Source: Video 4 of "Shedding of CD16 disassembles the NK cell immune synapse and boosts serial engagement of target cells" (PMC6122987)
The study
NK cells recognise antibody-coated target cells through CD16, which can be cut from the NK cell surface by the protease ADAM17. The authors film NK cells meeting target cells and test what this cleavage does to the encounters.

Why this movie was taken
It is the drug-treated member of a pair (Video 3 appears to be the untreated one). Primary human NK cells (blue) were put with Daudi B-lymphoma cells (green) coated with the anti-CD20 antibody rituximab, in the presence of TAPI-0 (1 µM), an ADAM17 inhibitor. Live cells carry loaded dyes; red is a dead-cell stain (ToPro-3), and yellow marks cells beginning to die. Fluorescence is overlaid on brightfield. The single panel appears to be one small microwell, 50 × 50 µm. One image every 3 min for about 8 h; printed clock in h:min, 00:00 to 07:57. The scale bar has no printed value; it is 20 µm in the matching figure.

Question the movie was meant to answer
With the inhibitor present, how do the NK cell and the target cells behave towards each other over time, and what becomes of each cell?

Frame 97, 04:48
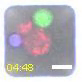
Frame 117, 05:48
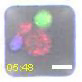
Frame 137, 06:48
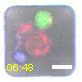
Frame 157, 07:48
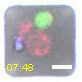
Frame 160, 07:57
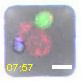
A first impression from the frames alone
The NK cell leaves on a long strand, swings about a fixed anchor and returns: an incomplete, apparently elastic detachment. Seen: the NK body narrows into a dumbbell, moves about a cell diameter or more from the corpses with a thin dyed strand behind it (clear at 06:21, 06:33 and 07:00), then is back at the corpses by 07:27. The anchor lies near the second corpse and the edge of the large one, while the NK flank comes free of most of the large corpse. Established: motile lymphocytes leave adherent rears or tethers when rear release fails. Inference: motility machinery works but rear de-adhesion fails, so the inhibitor phenotype may be a rear-release defect and not a loss of drive to leave. Release is also uneven: broad contact with one corpse is lost while a small anchor persists.

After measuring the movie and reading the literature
A tethered killer cell wanders off and returns
In the one drug-treated well filmed, the killer cell moved its body about 10 µm away from the tumour cells it had killed, stayed joined to them by a trailing strand for about an hour and came slowly back, which fits an already described "attached but trying to leave" phase and is not shown to be elastic or caused by the drug.

What could not be tested comes first: this is one excursion by one NK cell in the only TAPI-0 movie, so neither its frequency nor a drug effect can be judged. An automatic test of elongated, necked shape, meant to separate treated from untreated, failed: it flags 39 of 160 treated frames, mostly outside the excursion, and 18 of 160 untreated frames.

The event itself is real. After killing two Daudi cells, the NK cell sits beside them for hours, its body about 5 µm from a point below the second corpse. From 05:54 it draws out; it is 12.5 µm away at 06:15 and 14.7 µm at 06:48, stays beyond 11 µm for about 50 minutes while swinging sideways some 7 µm, and is back at 6.5 µm by 07:24 (50 µm well as scale). Neighbours barely move. A dyed strand joins body and corpse; in the faintest frames its colour is no longer above background and only a grey line is seen.

Two words in the finding go too far. 'Elastic': the strand bends, the distance is held, and the return takes about 20 minutes with backward steps, although a brief recoil could hide between images. 'Fixed anchor': the strand near the attachment shifts about 3.5 µm sideways and back.

The simplest account is incomplete rear release. IL-2-activated NK cells in microwells are already described as staying attached while visibly seeking to migrate away, for 110 min on average, in a study without antibody-coated targets or inhibitor (PMC3945532). Whether TAPI-0 spares the drive and blocks only the rear is undecided. For it, the drug slows NK cells on rituximab but not on ICAM-1 alone, and the matched untreated cell stretches briefly, then comes free. Against it, two of about five cells on MICA glass make necked excursions without inhibitor, slower movement on rituximab could itself be reduced drive, and the treated cell hardly moved for hours beforehand. Late shrinkage and dimming occur in both wells, so partial decline of the cell is not excluded.

Fig 7C shows this very cell as 'unable to detach', with stills at 114 and 480 min; the excursion lies between them and is neither described nor counted there or in Fig S5. What remains is modest: a yes/no detachment score hides a partly released state that could be counted in the existing recordings.

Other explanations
1. Elastic tether recoil returns the cell (0.1). For: it ends near its start. Against: bent strand, 50 min hold, slow return with reversals. A 3 min interval cannot exclude a brief recoil.
2. Return by the cell's own crawling or rear contraction (sub-question within the best explanation, about 0.5 for crawling). For: slow, irregular return. A pale, weakly dyed bulge lies on the far side of the body at 07:06-07:15; it could be a protrusion or a bleb. Undecided.
3. Membrane nanotube drawn as two membranes part (0.1). For: single NK tubes average 12.5 µm (PMC3480409), similar in length. Against: it starts as a thick dyed neck; but blur sets the measured width, so a thin tube is not excluded in the faint frames.
4. NK cell dying or fragmenting (0.15; may coexist). For: blue signal of the largest NK object falls from about 13,500 to 7,000, dark rim, red fills the bridge after 07:00 (R-G about 30 to 57). Against: the untreated Video 3 cell also shrinks and dims (about 12,000 to 6,500); the body keeps moving; no clear red in it.
5. Passive drift, focus or spliced frames (<0.02): neighbours stay put, no jump in frame differences.

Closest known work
Nearest: PMC3945532 (opened in passages): IL-2-activated human NK cells in microwells; an 'attachment' phase in which the NK cell stays attached but visibly seeks to migrate away, mean 110 min. Same: cell type, activation, confinement, behaviour. Differs: no antibody-coated targets or ADAM17 inhibitor; no measured strand or return in the passages read. Left as new: only one measured out-and-back excursion under TAPI-0.
PMC6122987 (source, opened): same cell, failed detachment reported, excursion not.
PMC8008054 (opened in part): TAPI-0 reduces detachment and serial killing with anti-CD20; no tether in passages read.
PMC3480409 (opened in part): NK-target nanotubes, similar length, 20-200 nm wide.
PMC13694715 (opened in part): GPR84-deficient neutrophils with long tethered rears, undulating and probing/retracting; another cell and cause.
PMC2994845 (opening only): calpain 2 and LFA-1 adhesion turnover in T cells.

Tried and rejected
Elastic recoil: not supported. Shape score meant to separate treated from untreated: failed, 39 versus 18 of 160 frames with most treated hits outside the excursion. An earlier by-eye width of 2-4 px was wrong; the apparent width is 5-9 px. First tracker merged neck and body and caught compression stripes by the wall; replaced by a bright-core track, which still jitters 1-2 px. NK shrinkage as a TAPI-0 effect: not supported, as the untreated cell does the same.

